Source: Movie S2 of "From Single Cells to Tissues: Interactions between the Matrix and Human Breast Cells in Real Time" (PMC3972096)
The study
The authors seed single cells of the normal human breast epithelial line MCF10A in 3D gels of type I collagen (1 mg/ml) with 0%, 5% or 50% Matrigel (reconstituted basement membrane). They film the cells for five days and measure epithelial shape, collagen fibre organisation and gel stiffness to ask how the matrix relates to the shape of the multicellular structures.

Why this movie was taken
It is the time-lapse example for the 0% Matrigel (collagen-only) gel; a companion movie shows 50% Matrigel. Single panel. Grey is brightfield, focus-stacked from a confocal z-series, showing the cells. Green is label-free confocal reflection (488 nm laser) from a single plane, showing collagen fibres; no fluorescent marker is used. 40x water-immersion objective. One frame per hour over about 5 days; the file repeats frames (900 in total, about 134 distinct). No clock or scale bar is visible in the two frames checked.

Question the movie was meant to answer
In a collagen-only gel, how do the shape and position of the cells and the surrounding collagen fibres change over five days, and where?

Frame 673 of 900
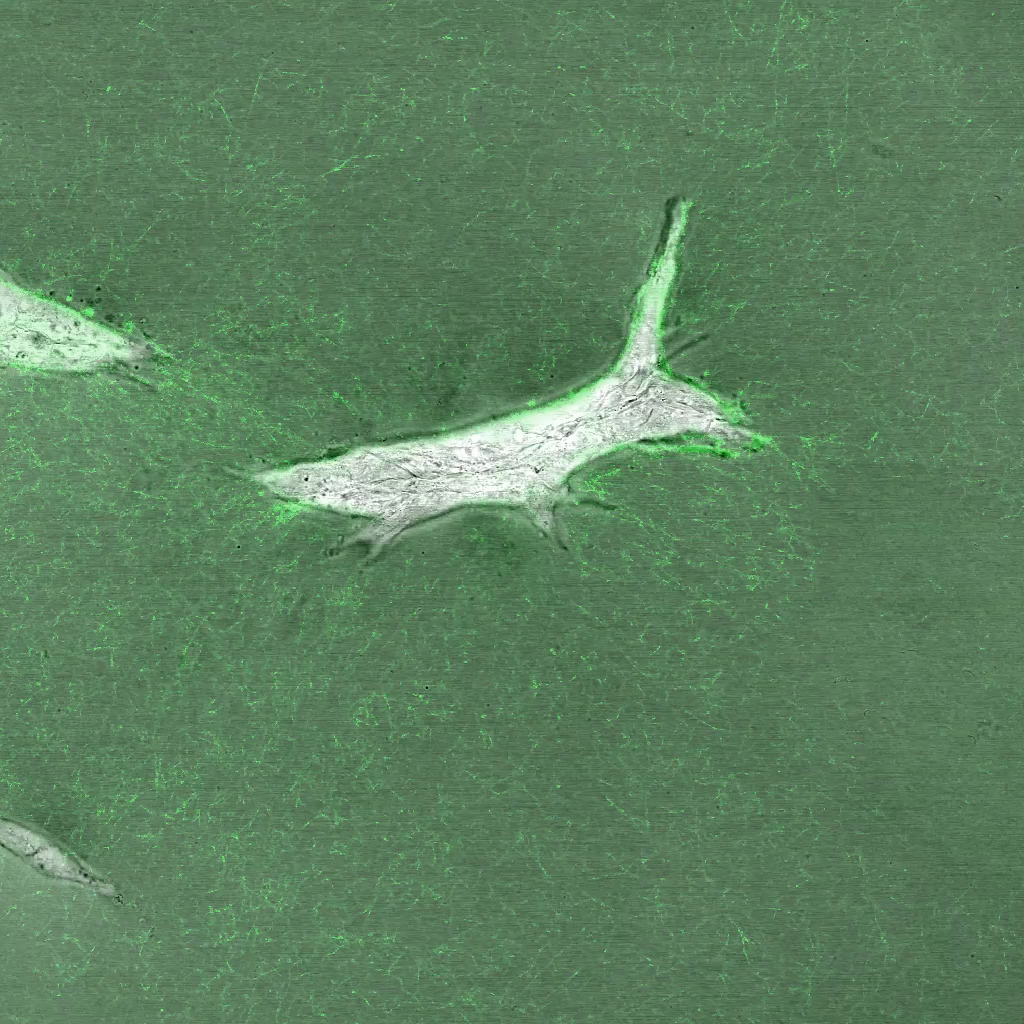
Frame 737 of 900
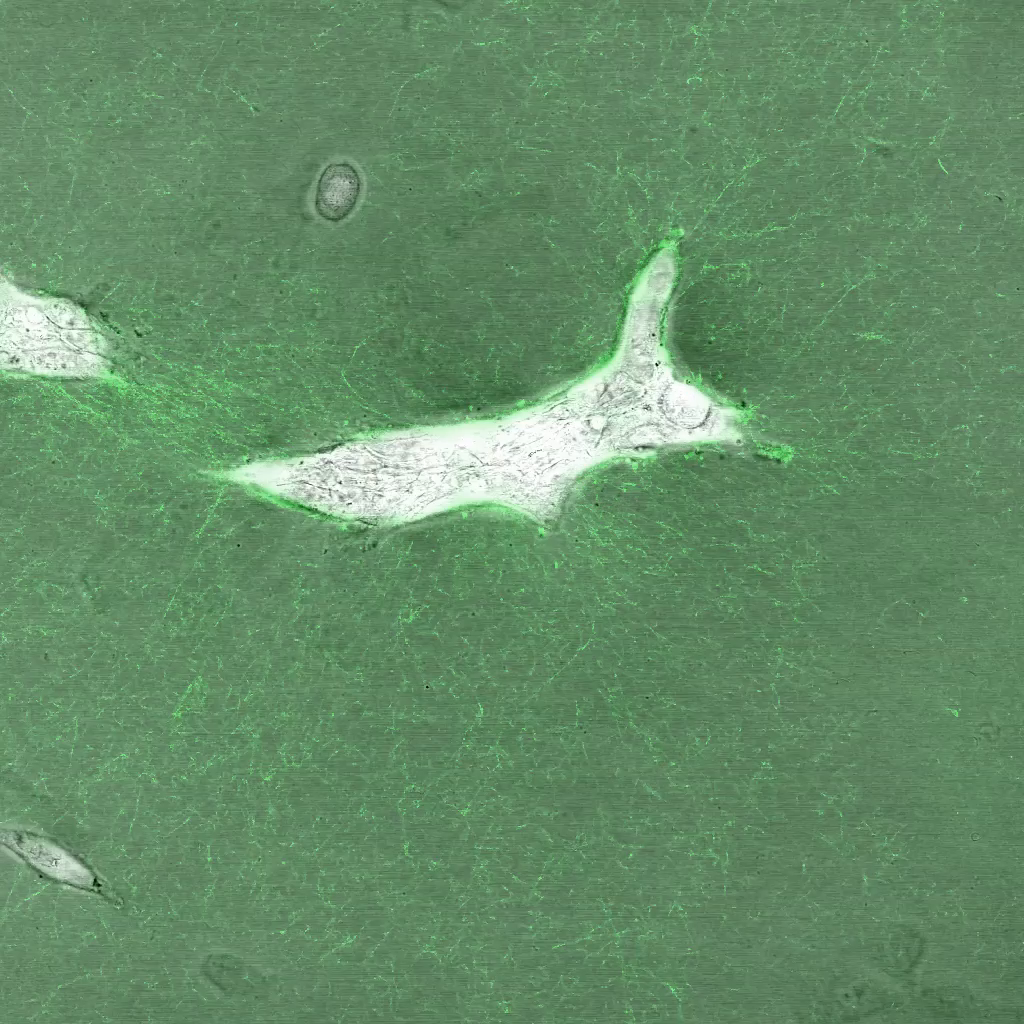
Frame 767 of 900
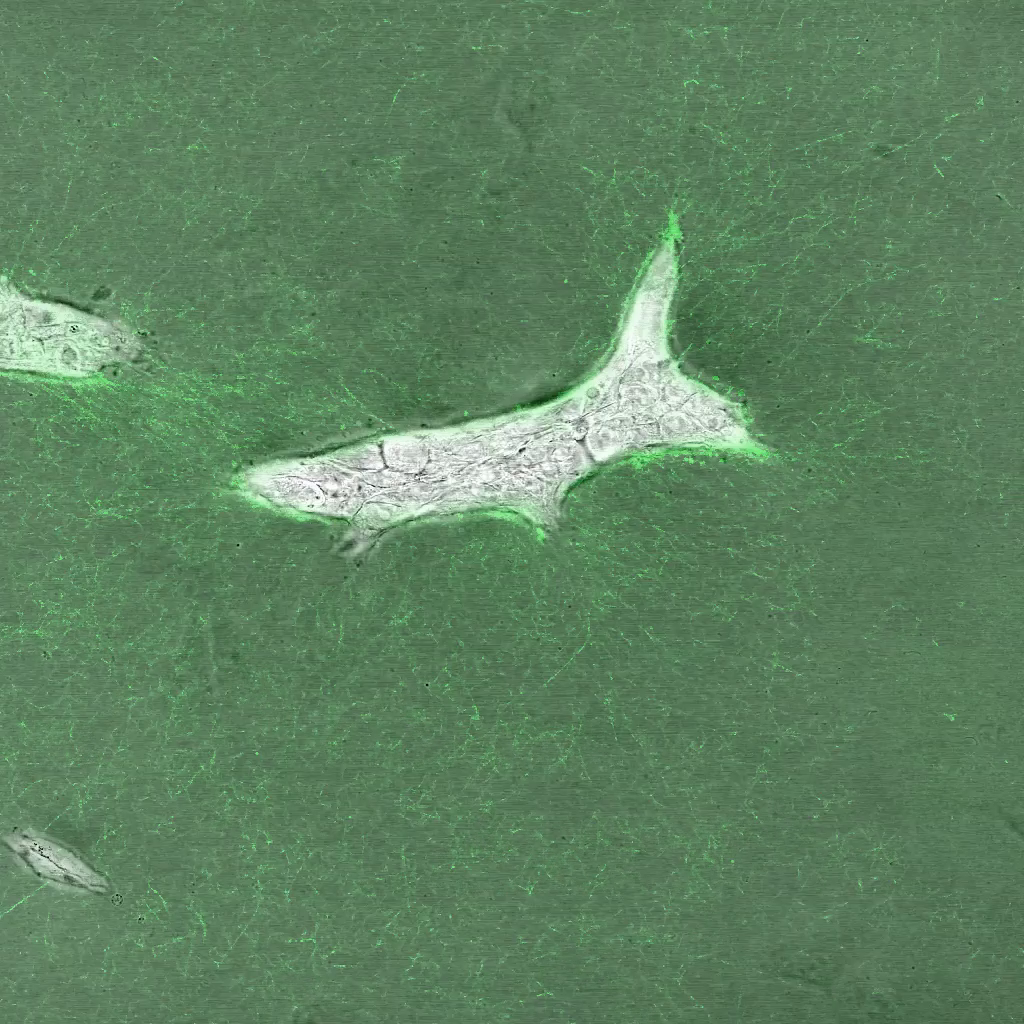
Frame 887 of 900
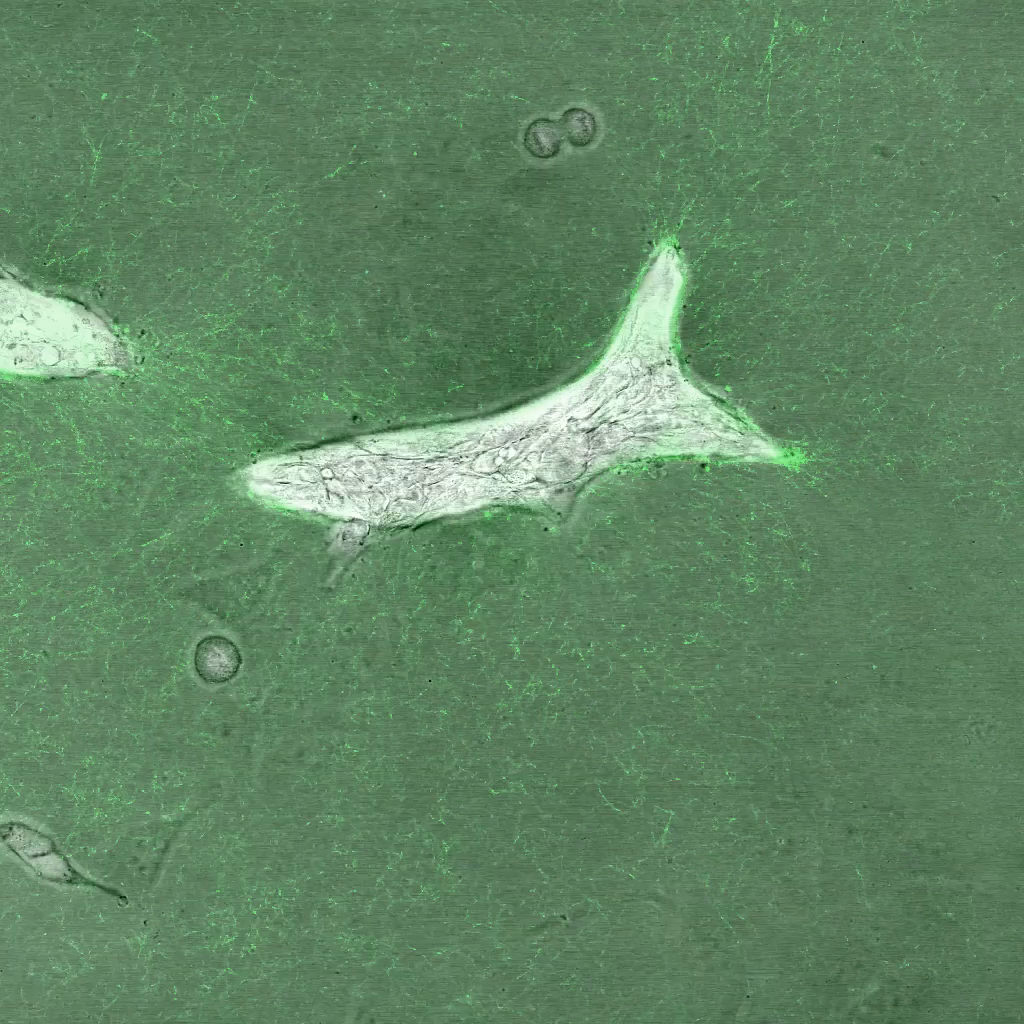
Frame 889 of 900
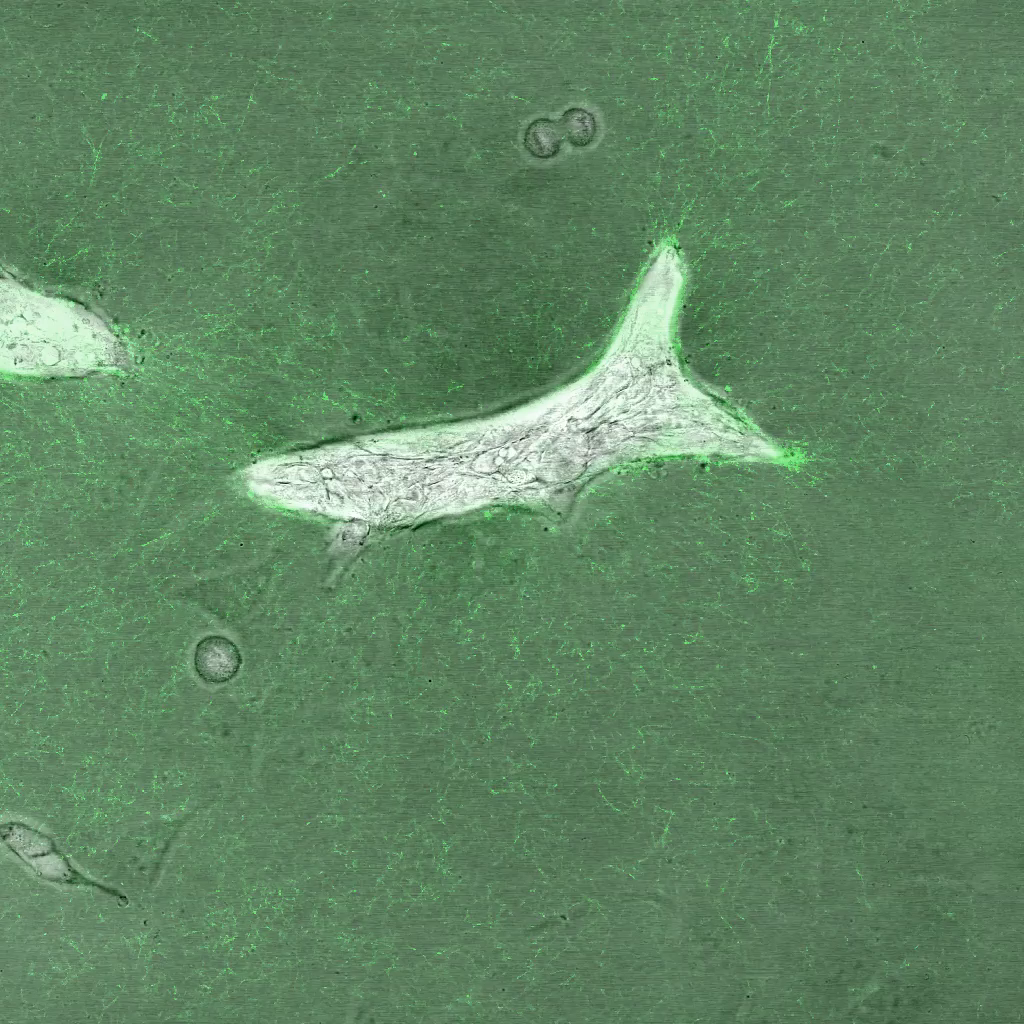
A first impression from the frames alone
A retracted prong leaves a collagen strand, and the permanent arm later extends along the same line: possible matrix memory. Seen: a thin collagen-coated prong extends from the far end (686-711). It then withdraws but leaves a bright strand beyond the blunted corner (736-762). By 787-838 a broad pointed arm reaches about the same place in the same direction and persists to the end. Known: contractile cells can plastically rearrange collagen, and aligned fibres can guide protrusion. Inference: the first probe may have written a track that the later, thicker arm reused. If so, failed probing could pre-pattern where a lasting arm forms. The alternative is that the same cell or polarity site simply protruded twice.

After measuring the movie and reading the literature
Cell cord probes, withdraws, then re-extends there
In one film, a clump of breast cells pushed a thin finger into a collagen gel, pulled most of it back within a few hours, left a tuft of dense collagen that shrank and faded, and then grew a broader arm to about the same spot; whether the tuft guided the arm is untested.

The deciding tests of matrix memory, cutting the strand, blocking contractility or viewing full collagen z-stacks, cannot be run on this movie. What follows is one event in one cord.

In this collagen-only gel a cord of MCF10A cells has one free end that probes repeatedly. Fingers appear at 481, 497, 511 and 527 and the end is a blunt corner from 541 to 647. From 661 a new prong grows, and by 691-707 it is a bright, collagen-capped finger.

I aligned images on distant fibres and followed the cell edge along the prong. It reaches 82 px, falls to 25 px at 751, returns to 72 px by 781 and ends at 73 px. Old and final tips are about 3 um apart. So the return to nearly the same point is real. With 60 distinct images, about 2 h apart by comparison with Fig. 5, the episode lasts around ten hours.

The strand is real but not fixed. Its outer end retreats with the cell, 94 to 69 px, and signal at the old tip falls from 55 to 12-13. That remnant is still above ordinary gel (95th percentile about 4.6), which counts against a pure recoil reading; a wider window did not separate it from the pre-prong level. A cell process is still in the line at 721, with granular residue at 737, so it was not clearly an empty track. The optical plane jumps at 707->721 and 767->781, so strand and arm brightness cannot be compared directly.

Did residue predict an arm? Of four coated prong tips measured here, one became the arm. The oblique prong's tip kept signal for about five images and made none, and an upper-corner tuft was brighter than the remnant but did not become the arm's point. This is too few to exclude guidance. The simplest reading, inferred, is one protrusive corner pulling its collagen cap out and in.

The idea is in print. The source paper says cells moved in directions first probed by protrusions, shows re-entry into cleared zones (Fig. S3), and its day-5 still shows this prong. The nearest opened paper, PMC6175826, reports densification persisting after protrusions retract, with migration through the opened channels; PMC8115695 reports back-and-forth branches building a guiding collagen cage. Only a single described example in a multicellular cord is left as new.

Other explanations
1. Matrix memory: collagen left by the prong guided the lasting arm. FOR: a weak remnant persists on the line until the arm arrives (12-13 against a gel 95th percentile near 4.6); collagen plasticity is established (PMC5635002, PMC8115695, PMC6175826). AGAINST: its outer end retreated about 25 px and most of its signal went first; 1 of 4 prong tips became an arm, and the one with the longest-lasting residue after withdrawal without re-extension did not. About 0.2.
2. Incomplete withdrawal: a thin process stays in the strand and is refilled. FOR: process at 721, granular dark-edged residue at 737, trace at 751. AGAINST: no clear bright body at 751. About 0.2; compatible with the main explanation.
3. Artefact only (drift, plane jump, repeated frames). Drift is excluded as the cause of the coincidence. Plane jumps distort green brightness but not the stacked-brightfield tip. About 0.05.
4. Geometry: this is the only free corner on that side, so a return near the same place is expected. Not separable from the main explanation.

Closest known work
Nearest, opened: PMC6175826 (passages). In plastic hydrogels protrusions cycle out and back, then the cell migrates through the opened channel; a figure legend states matrix densification persists after protrusions retract. Differs: single MDA-MB-231 cells, synthetic networks, controls present.
PMC3972096 (opened; source): direction probed by a protrusion is later taken by the cell; no mention of this episode.
PMC8115695 (passages): human mammary organoid branches advance back-and-forth and plastically build a collagen cage that guides elongation. Differs: primary cells, cage persists after the branch is collapsed.
PMC5635002 (passages): collagen bundles made by cell traction become permanent with dwell time.
PMC8956187 (passages): single cells make self-reinforcing contact guidance cues.
PMC4589685 (passages): from title and abstract, alignment directs protrusions; nothing on retraction found.
PMC8550756 (abstract only): bundled collagen next to elongating mammary aggregates.
Left as new: only one described example of the sequence in a multicellular MCF10A cord in collagen.

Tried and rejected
Drift as the cause of the overlap: rejected. A strand fixed at full length: rejected, its outer end recedes. My earlier statement that the strand returned to pre-prong level: narrowed, since a smaller window finds it above gel background at 751-767. Comparing strand brightness across 767-781: rejected, the plane changes. Collagen residue as a predictor of arms: 1 of 4 prong tips, too few for statistics and partly in different planes. Causal tests cannot be run here.

